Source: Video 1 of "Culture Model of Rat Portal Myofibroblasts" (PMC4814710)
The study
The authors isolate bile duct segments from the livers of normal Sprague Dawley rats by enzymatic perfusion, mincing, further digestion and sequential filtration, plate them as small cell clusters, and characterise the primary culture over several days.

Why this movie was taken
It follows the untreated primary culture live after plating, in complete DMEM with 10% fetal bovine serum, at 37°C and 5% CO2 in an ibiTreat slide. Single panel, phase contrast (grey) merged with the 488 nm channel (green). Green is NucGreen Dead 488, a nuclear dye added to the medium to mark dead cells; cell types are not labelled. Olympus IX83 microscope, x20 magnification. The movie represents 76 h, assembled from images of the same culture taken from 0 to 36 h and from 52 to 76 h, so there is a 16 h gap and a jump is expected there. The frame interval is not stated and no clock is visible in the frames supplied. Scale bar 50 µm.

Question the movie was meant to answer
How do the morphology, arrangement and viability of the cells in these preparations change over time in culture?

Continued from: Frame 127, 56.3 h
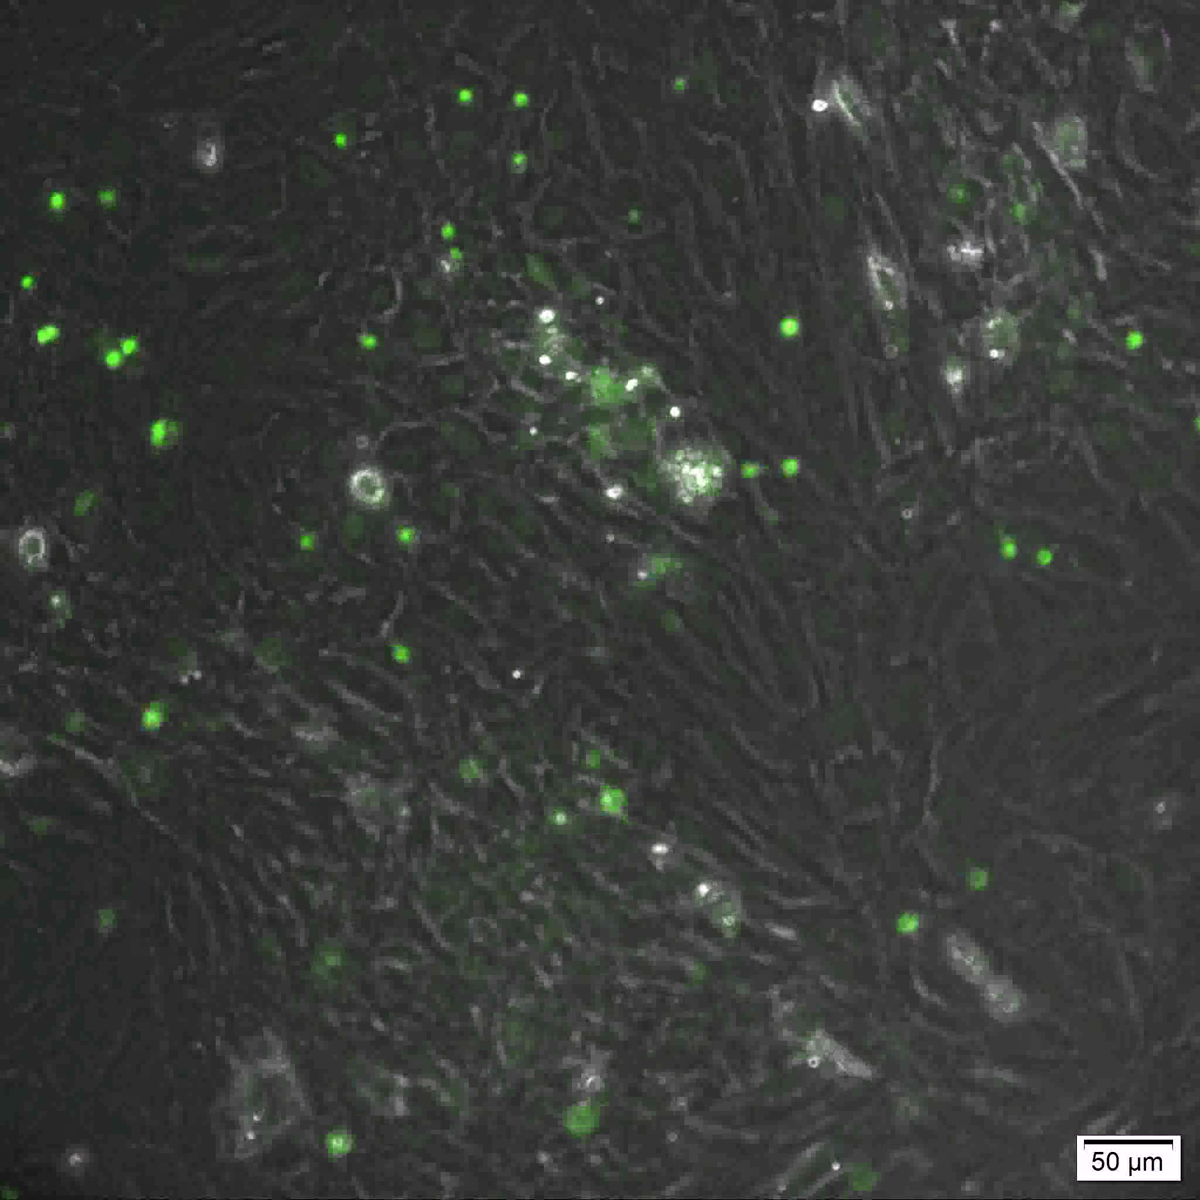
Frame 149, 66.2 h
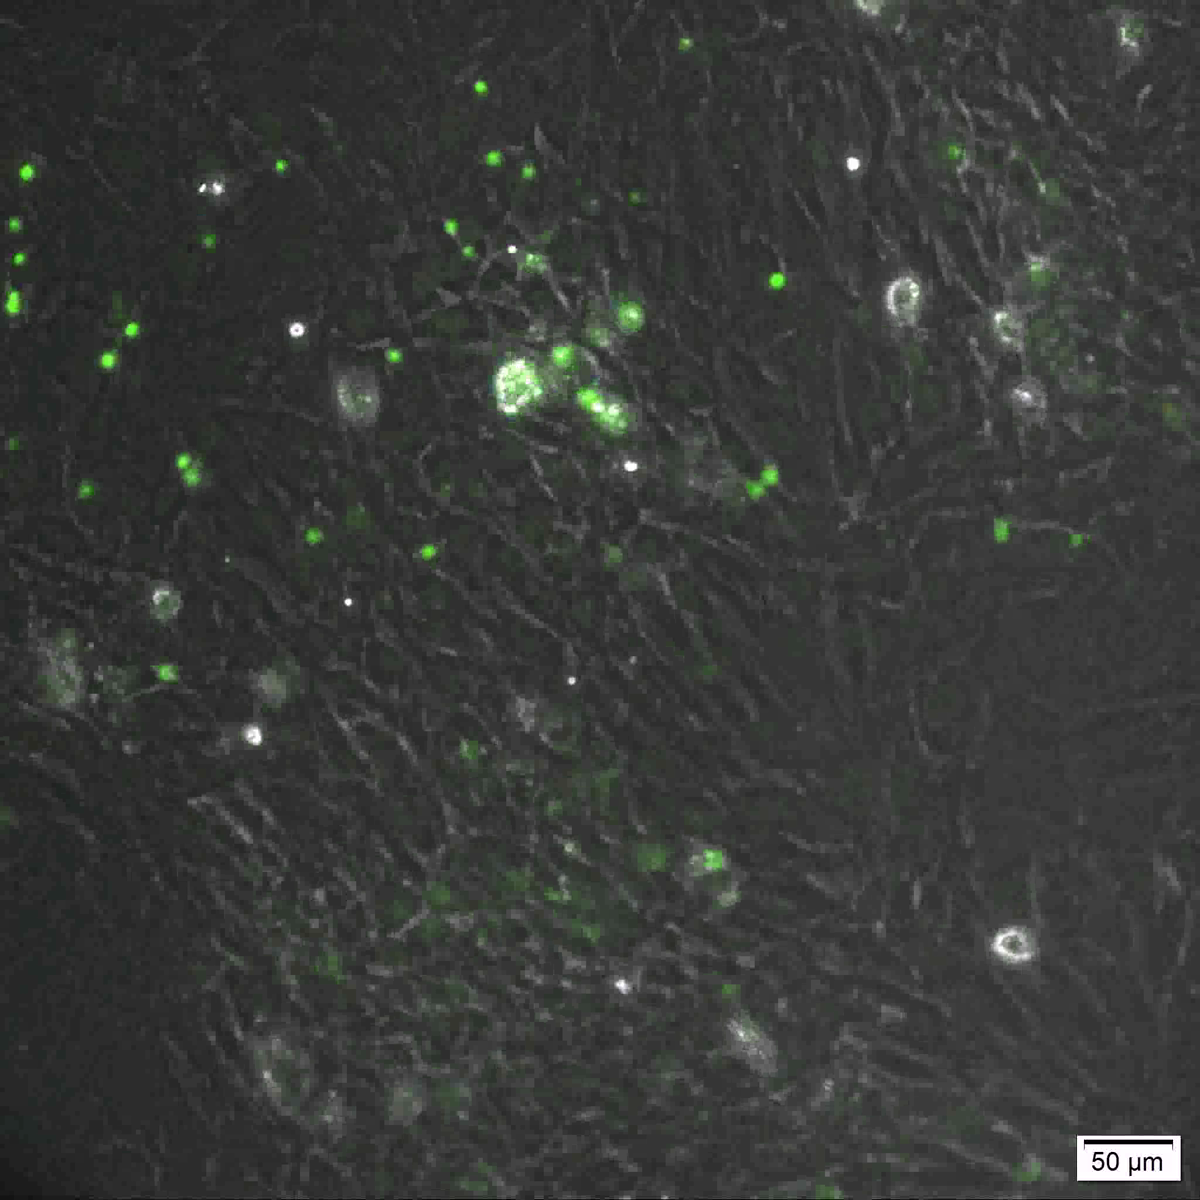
Clearance of the dead now concentrates around the central cluster's remains, which strengthens the case for phagocytes there. The large granular cell noted earlier moves off from 56.8 h, leaving a flatter granular body behind, so two cells may have overlapped there. It changes course repeatedly among the fragments. By 61.2 h NucGreen-marked bodies ring it, and the refractile trail thins. By 63.0 h some of its bright granules are labelled, and at 66.2 h it is a compact ball with only a few marked bodies beside it. Macrophage-like engulfment fits best, but this cell could be dying itself, or dead cells could be sticking to it.

The rounded cell to its left, apparently the one that took up the marked pair, still largely excludes the dye. It flattens by 61.2 h, elongates, then rounds again after moving about 50 µm without dividing. Near the lower-right margin, a cell where the earlier division occurred spreads, then rounds and turns refractile, so rounding alone need not mean death or mitosis.

Discrete dead cells disappear from the lower left while many at the upper left persist. The total barely changes, at about 40–45, partly because the central debris separates into distinct bodies, and there is no new wave of death. The aligned spindle layer remains, without a cobblestone epithelium.

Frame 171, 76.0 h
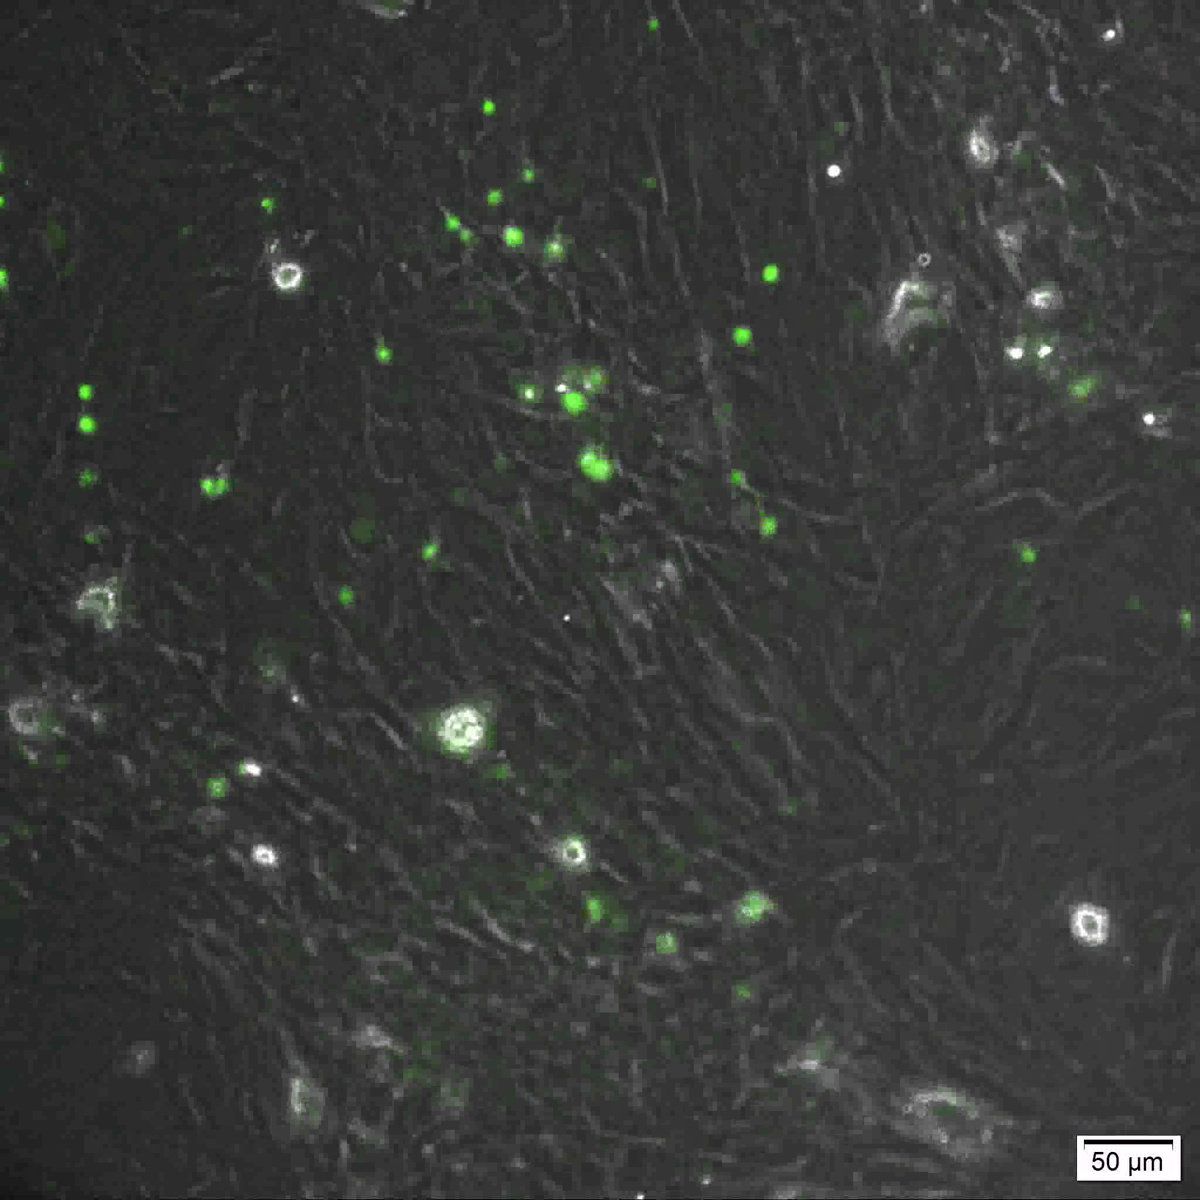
The large granular cell now behaves like a live, roaming phagocyte. It works among the central cluster's dead cells until about 71 h, then leaves on a winding path of roughly 300 µm, ending about 200 µm away by 76.0 h, while dead cells near its route barely move. It can be followed without a break. A small NucGreen-marked body trails from it at 72.4–72.9 h and is no longer separate by 73.3 h, perhaps taken up or lost from view. It then lingers beside another dead cell at 73.3–74.2 h but moves on and leaves it in place, so contact does not always end in engulfment. This sustained movement argues against my earlier idea that it might be dying; label within it is best explained by engulfment. A macrophage is probable but unproven.

Two dye-excluding cells, at the upper left and lower right, alternate between round and flat without dividing, and both end rounded, so their rounding reflects changing adhesion.

The central debris shrinks to a few bodies, with no new wave of death. The survivors end as an aligned, spindle-shaped layer, probably fibroblast-like, without a cobblestone biliary epithelium or visible duct.

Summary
Bile duct cells normally survive through contacts with matrix and neighbours, which isolation disrupts. I quote labelled times; before the gap they run late by up to 10 h, and after it early by up to about 5.5 h, shrinking to zero at the end. At 0 h, four compact clusters hold rounded cells, few marked by NucGreen. Over the next 20 h many cells lose membrane integrity, probably from isolation damage or anoikis, while survivors attach, first in the central cluster at about 7 h. From about 20 h spindle-shaped or branched cells move out of the mounds, and all four clusters are spreading by 34 h. Adhesion and actomyosin traction probably flatten the mounds and carry dead cells apart on living ones, with no new wave of death by 46.0 h. Across the unfilmed interval, between 46.0 and 46.5 h, a nearly continuous, already aligned living layer replaces the mounds. It persists to 76 h; cells in it divide at least occasionally, marked cells become sparser, and probably phagocytic cells move over it.

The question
The movie answers this partly. Morphology and arrangement are clear: round cells in compact clumps (0 h) give rise to spindle-shaped outgrowths (27.3 and 40.7 h), then a nearly confluent, aligned layer (46.5 to 76 h). No lasting cobblestone epithelium or duct appears. Viability is less clear. Early death is extensive, yet survivors occupy almost the whole substrate; fewer marked cells later means dead material was lost or cleared, not that cells recovered. Mounds hide their interiors, and the gap conceals confluence and most of the drop in label. Without lineage markers, the movie cannot separate fibroblast overgrowth from cholangiocytes changing shape; freshly isolated mouse cholangiocytes expand poorly in culture (PMC12819578), which makes overgrowth plausible.

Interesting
First, living cells clear the dead. A rounded cell covers a marked pair, whose label fades to background (48.3–55.4 h) while free dead cells nearby stay bright; I am fairly confident this is engulfment. A large granular cell gathers marked bodies near the central remains, then travels to a point about 200 µm away (71–76 h), passing one dead cell without removing it. Both could be co-isolated macrophages, but this is less certain. CD68 staining and a pH-sensitive label on dead cells would test engulfment; macrophage depletion would test its importance.

Second, heavily labelled mounds yield vigorous outgrowth (left cluster, 28.6–34 h), so surface death probably masks living cells. I am fairly confident. Confocal imaging with live and dead dyes would measure survival by depth.

Third, closely packed polygonal outlines near the central cluster (46.5 h) become indistinct by 56.3 h. Epithelial cells might be overgrown or become mesenchymal-like; my confidence is low because detail softens across the whole field. Staining for CK19, E-cadherin, vimentin and α-SMA over time, with cholangiocyte lineage tracing, would distinguish these; EdU would show which cells proliferate beyond the one clear division (55.0–56.3 h).

